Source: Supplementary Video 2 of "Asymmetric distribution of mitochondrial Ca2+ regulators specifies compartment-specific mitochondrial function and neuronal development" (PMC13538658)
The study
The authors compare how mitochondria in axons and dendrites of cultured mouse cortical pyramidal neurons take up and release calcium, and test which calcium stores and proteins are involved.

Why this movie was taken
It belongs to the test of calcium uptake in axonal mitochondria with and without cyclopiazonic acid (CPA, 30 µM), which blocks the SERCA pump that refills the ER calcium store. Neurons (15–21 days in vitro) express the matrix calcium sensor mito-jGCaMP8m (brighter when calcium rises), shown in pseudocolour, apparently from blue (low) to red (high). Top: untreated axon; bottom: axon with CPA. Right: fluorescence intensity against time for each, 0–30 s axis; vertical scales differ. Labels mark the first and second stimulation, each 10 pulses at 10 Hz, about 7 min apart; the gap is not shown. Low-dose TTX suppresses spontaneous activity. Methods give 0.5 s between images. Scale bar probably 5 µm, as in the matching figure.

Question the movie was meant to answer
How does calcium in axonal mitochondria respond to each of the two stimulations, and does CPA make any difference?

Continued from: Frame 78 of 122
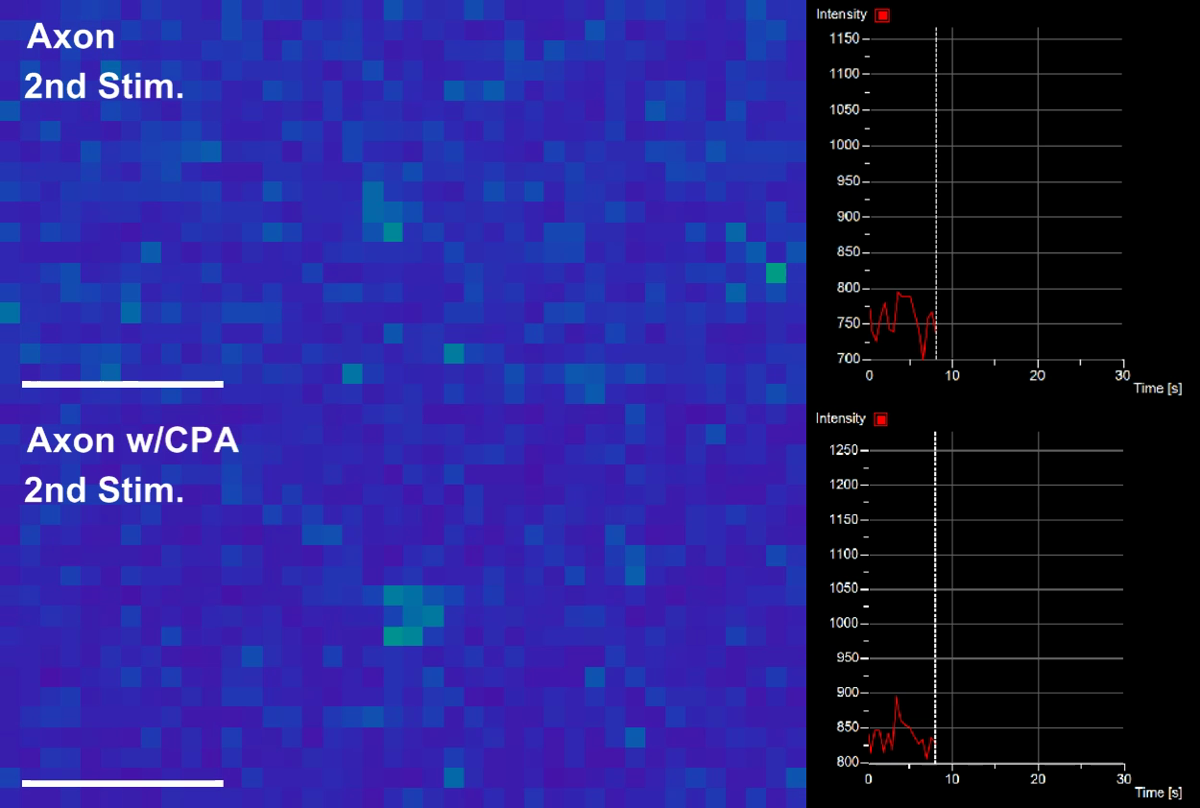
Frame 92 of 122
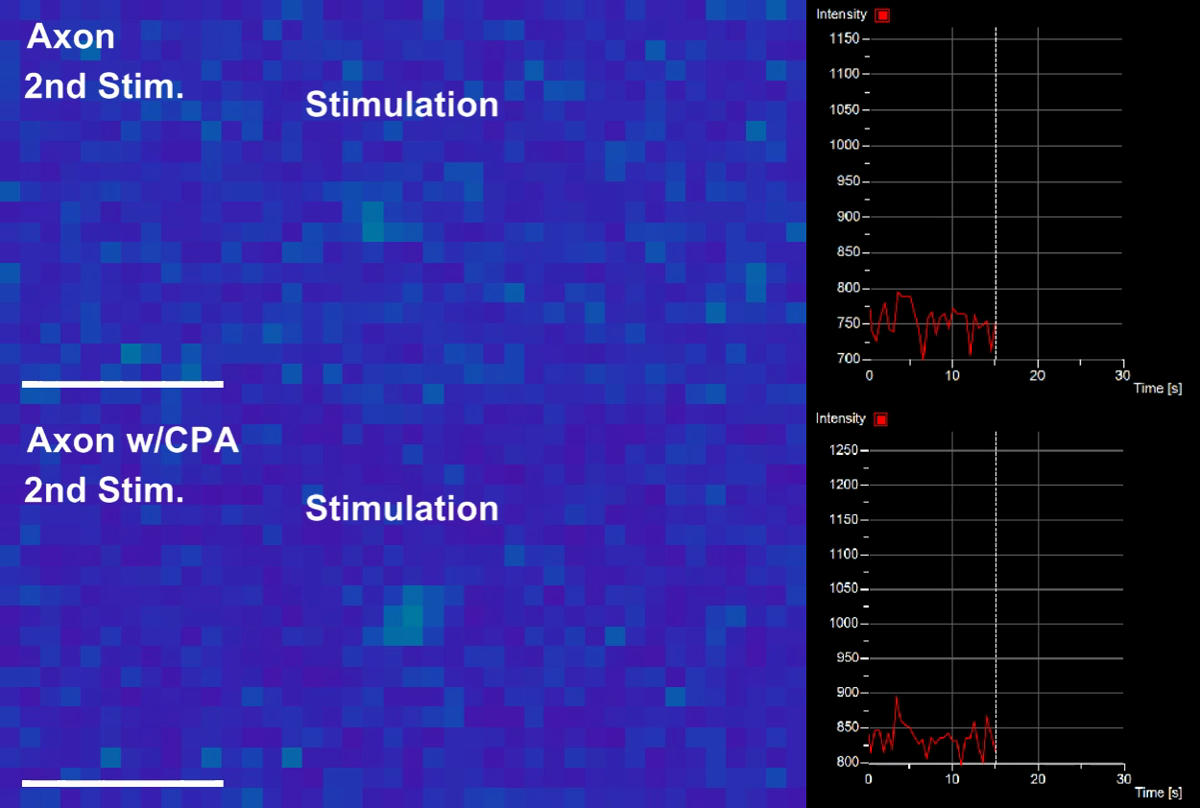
The second train is just starting, and neither mitochondrion has visibly taken up calcium yet. Mito-jGCaMP8m in the untreated organelle stays between about 705 and 775, and in the CPA-treated one between about 800 and 865, so both matrices remain at rest. This sample comes at about 15 s; in the first recording the CPA-treated mitochondrion had risen by about 15.5 s and the untreated one about a sample later. The lack of response is therefore not yet a delay or failure. Only the first pulses may have fired, and calcium near the uniporter has probably not built up enough.

The CPA-treated mitochondrion now has a steady baseline close to its first one, so prolonged SERCA block has not left it visibly loaded. Its brief rise near 3.5 s did not recur at that size. If its ER is now more depleted, the next second or two will test whether plasma-membrane entry alone can still drive uptake.

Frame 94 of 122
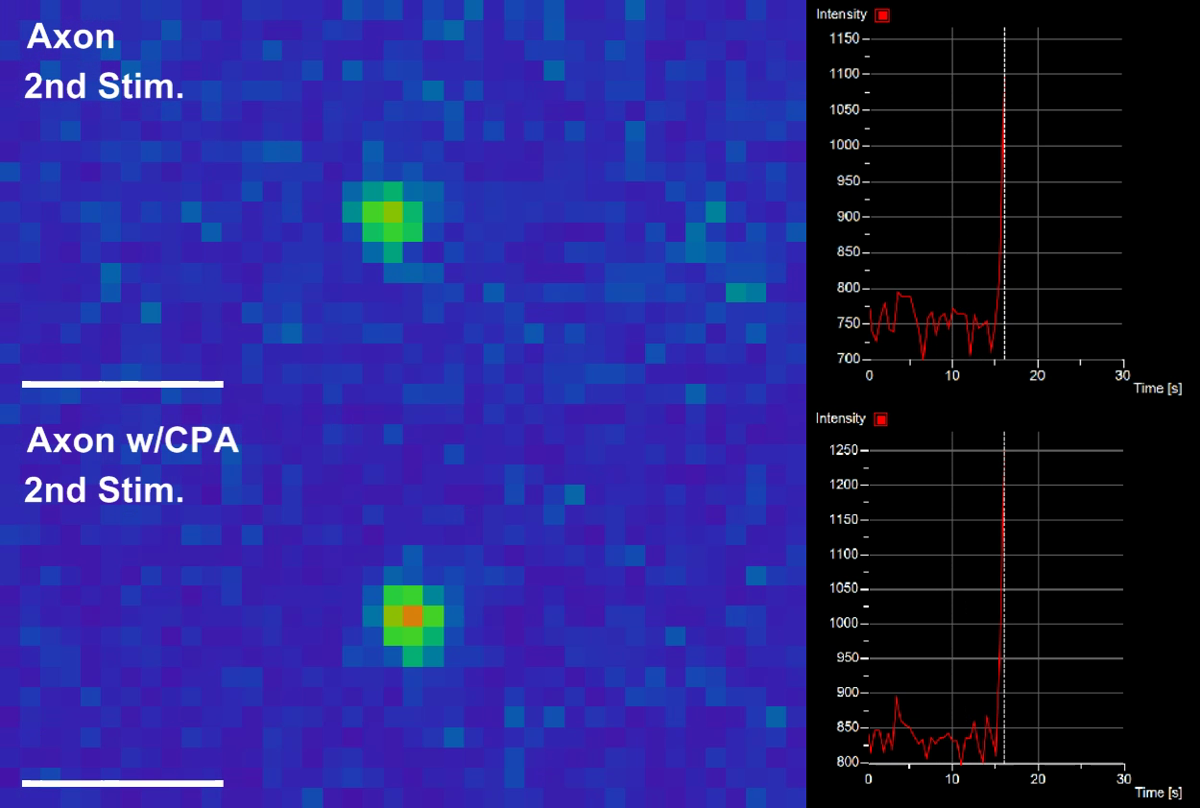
Both mitochondria take up calcium again within about a second of the second train's start, so in this CPA-treated axon uptake survives prolonged SERCA block. Mito-jGCaMP8m in that organelle climbs from about 820 to 955 and then to roughly 1,255, while the untreated one edges up to about 815 before jumping to nearly 1,100. The CPA-treated organelle has gained about 420 units, as at this moment of the first train, and the untreated one about 345, against about 235 then, so neither uptake has slowed. The peaks may still be coming.

The result weakens the idea that the first CPA response ran on leftover ER calcium. If seven more minutes and an earlier train further drained the store, a dependent response should have shrunk. The study's companion dendrite recording shows what that looks like: with CPA, the dendritic mitochondrion responds to the first train but not to the second. In the axon, plasma-membrane entry probably supplies the uniporter, although ER content is not measured here. The undiminished speed also suggests the matrix still has a membrane potential to drive uptake.

The CPA-treated mitochondrion again shows the stronger early rise, so the difference repeats in this pair. A dimmer sensor or distance from calcium channels could explain it without CPA.

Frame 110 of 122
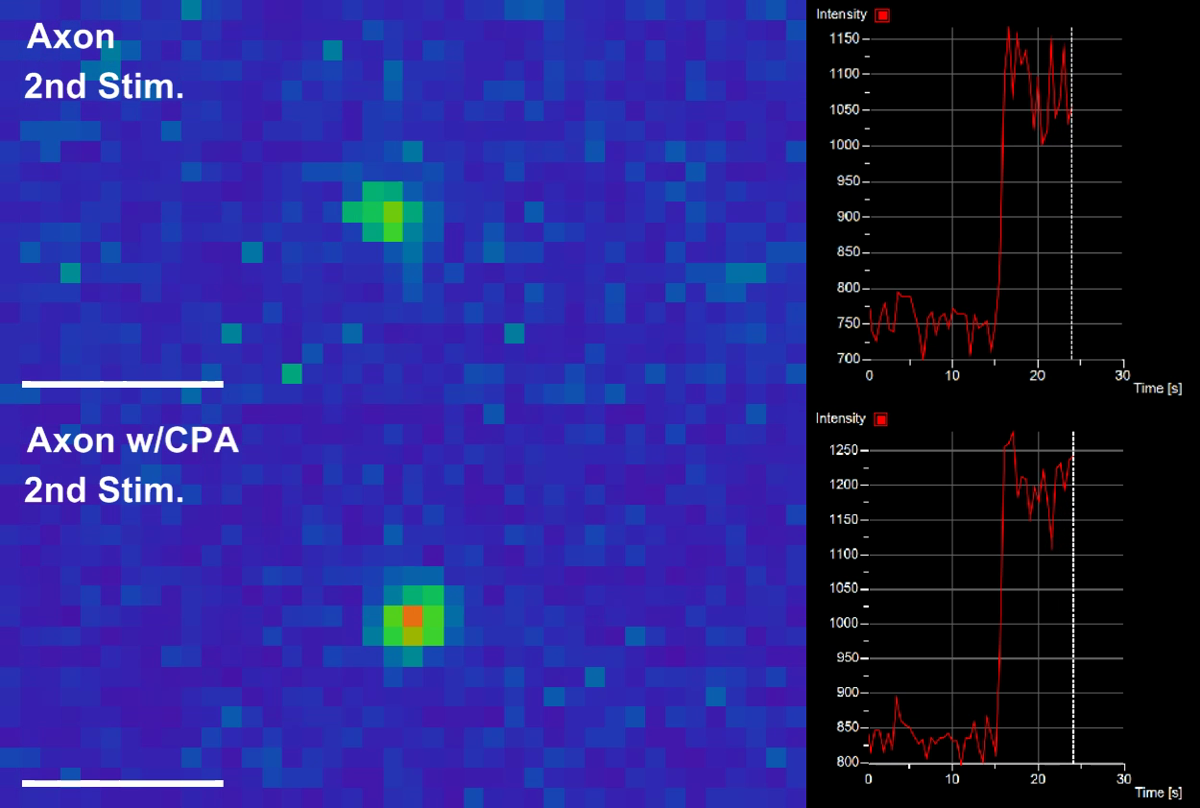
Both mitochondria finish most of their loading within about a second and then hold most of the calcium for the next 7 s, again showing slow export after fast uniporter entry. In the CPA-treated organelle, mito-jGCaMP8m peaks near 1,275, about 440 units above rest and at least as large as its first response. Longer SERCA block has therefore not reduced uptake here, which strengthens the case that plasma-membrane entry can supply the uniporter, although similar peaks could partly reflect a saturating sensor. The level then fluctuates between about 1,110 and 1,245, about four-fifths of the rise.

The untreated mitochondrion peaks near 1,165 and then swings between 1,000 and 1,150. Its single-sample peak matches the first train's, but its average over the first 2 s after the peak is about 375 units above rest, against about 275 then. It has therefore probably taken up more calcium this time, or come into better focus after the gap, and its higher plateau does not require slower export. Residual calcium in the cytosol or altered uniporter gating after the first train could raise the second load, but neither is reported here.

Over these 7 s the noise hides any clear difference in export between the two organelles, so the earlier hint that CPA slows recovery is not yet repeated. The rebounds after each dip are probably noise, not renewed uptake.

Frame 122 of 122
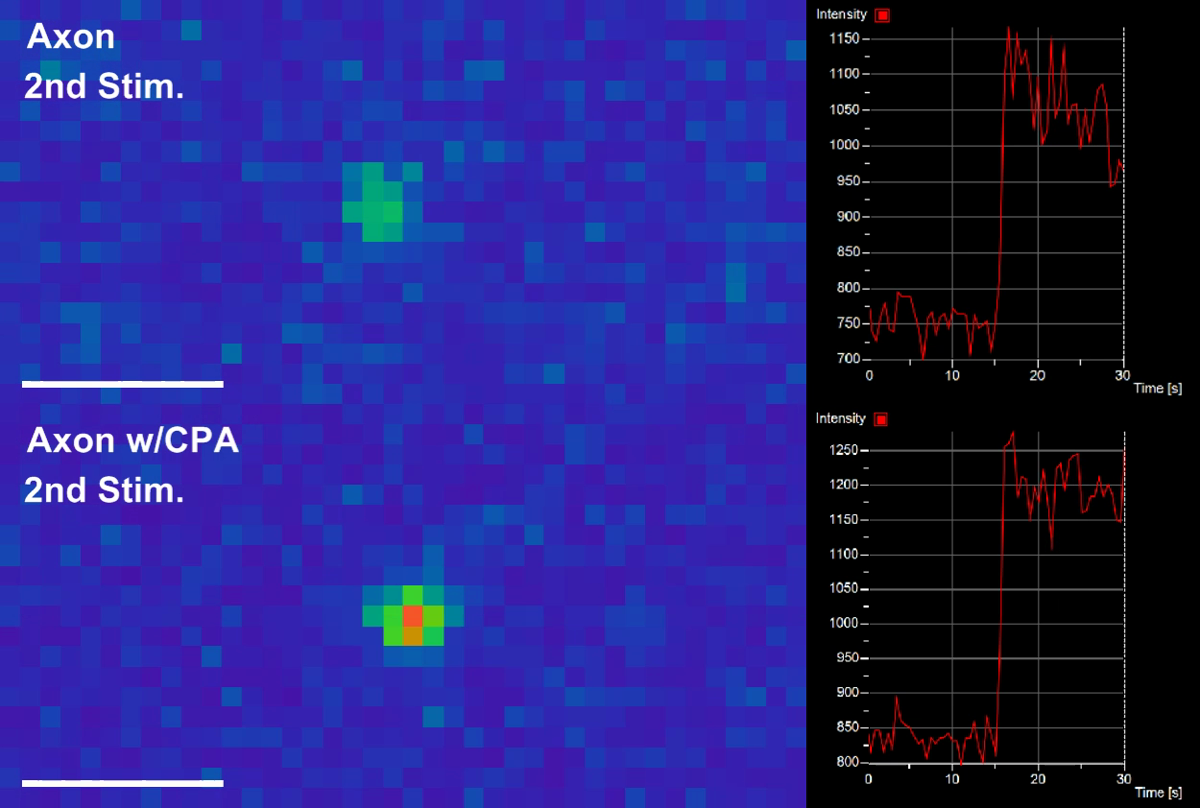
The untreated mitochondrion slowly exports calcium, while the CPA-treated one keeps most of its load to the end. Untreated mito-jGCaMP8m drifts from swings of 1,000–1,150 to mostly 1,000–1,090, then drops to about 945 and ends near 965. Averaged over the last 3 s, it keeps nearly three-fifths of its peak rise. Those last low samples could be partly noise, but the slower decline before them fits gradual export, probably through NCLX. The CPA-treated organelle varies between about 1,150 and 1,250, still about four-fifths of its rise. Its final jump is a single sample, not new uptake.

The retention difference seen after the first train therefore repeats in this pair: the untreated matrix declines by about 10 units per second after its peak, the CPA-treated one by no more than about 3. Blocked ER uptake that keeps cytosolic calcium high could explain it, but so could sensor saturation or variation between organelles.

Across the movie, both trains load both mitochondria within about a second, and CPA shrinks neither response in this pair. Axonal uptake here probably relies mainly on plasma-membrane calcium entry rather than ER release. One organelle per condition, with ER depletion unmeasured, cannot settle that alone.

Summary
In axons, spikes open voltage-gated calcium channels, and mitochondria are known to import the calcium through the uniporter and export it 10–100 times more slowly, mainly through NCLX (PMC8172942). Mito-jGCaMP8m reports the matrix side of this cycle. Both mitochondria rest for about 15 s, then load within roughly a second of the first train: the untreated one rises from about 775 to 1,150, the CPA-treated one from about 830 to 1,260. By 30 s the untreated matrix has lost slightly more than half its peak rise, while the CPA-treated one keeps about three-quarters. During the unseen gap of about 7 minutes both return near rest, so the load is reversible even with SERCA blocked. The second train, again at about 15 s, loads both just as quickly, to about 1,165 and 1,275. By 30 s the untreated matrix has lost about two-fifths of its rise, and the CPA-treated one only about a fifth. Each organelle stays in place within a recording and reappears within about 0.5 µm after the gap, so the traces probably follow the same mitochondria throughout.

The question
Both axonal mitochondria respond to both trains with fast, large, sustained matrix calcium rises, and the second response is at least as large as the first (peaks: untreated about 380 then 410 units; CPA about 430 then 440). CPA visibly weakens neither uptake, which suggests that plasma-membrane entry can drive it without a refilled ER store. Frames 32–34 and 92–94 show the onsets, and frames 61 and 122 the full traces. The study's companion dendrite recording makes this more telling: with CPA, that dendritic mitochondrion responds to the first train but not at all to the second, so the protocol can remove a store-dependent response. The movie shows the responses clearly but answers the CPA comparison only partly: there is one organelle per condition, intensities are raw, the sensor may saturate, and ER depletion in this axon is not measured. In hippocampal neurons, SERCA inhibition is reported to reduce presynaptic calcium influx through ER calcium sensing (cited in PMC10467020); no matching loss of matrix uptake appears here, although saturation could hide a modest one.

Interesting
First, the CPA-treated mitochondrion retains more of its load after both trains. The study's two other axon recordings without CPA or knockdown also lose about 40–55% of their rise by 30 s. SERCA may normally help lower cytosolic calcium, so blocking it could prolong uniporter entry against export. My confidence in that cause is low: organelles differ, saturation hides export, and a CPA-treated axon overexpressing MICU2 in another of the study's movies does decline visibly, so CPA alone does not guarantee retention. Recording the same mitochondria before and after CPA with a lower-affinity sensor and a cytosolic calcium indicator would test this.

Second, about one second of firing leaves matrix calcium raised for at least 14 s; in the study's longer axon recordings without CPA or knockdown, the fall to about a tenth of the rise takes roughly a minute. This could extend dehydrogenase activation and ATP supply beyond the spikes. I am confident of the persistence here, but not of its purpose. NCLX knockdown with NADH and ATP imaging would test the cause and effect.

Third, the untreated mitochondrion seems to carry a larger load after the second train: about 375 units above rest over the 2 s after the peak, against about 275 after the first, despite similar single-sample peaks. Earlier activity might enhance calcium entry or uniporter opening, or the organelle may simply be in better focus. The fractions later retained overlap within noise, so slower export is not needed. Confidence is low. Repeated trains at varied intervals across many organelles would show whether it recurs.

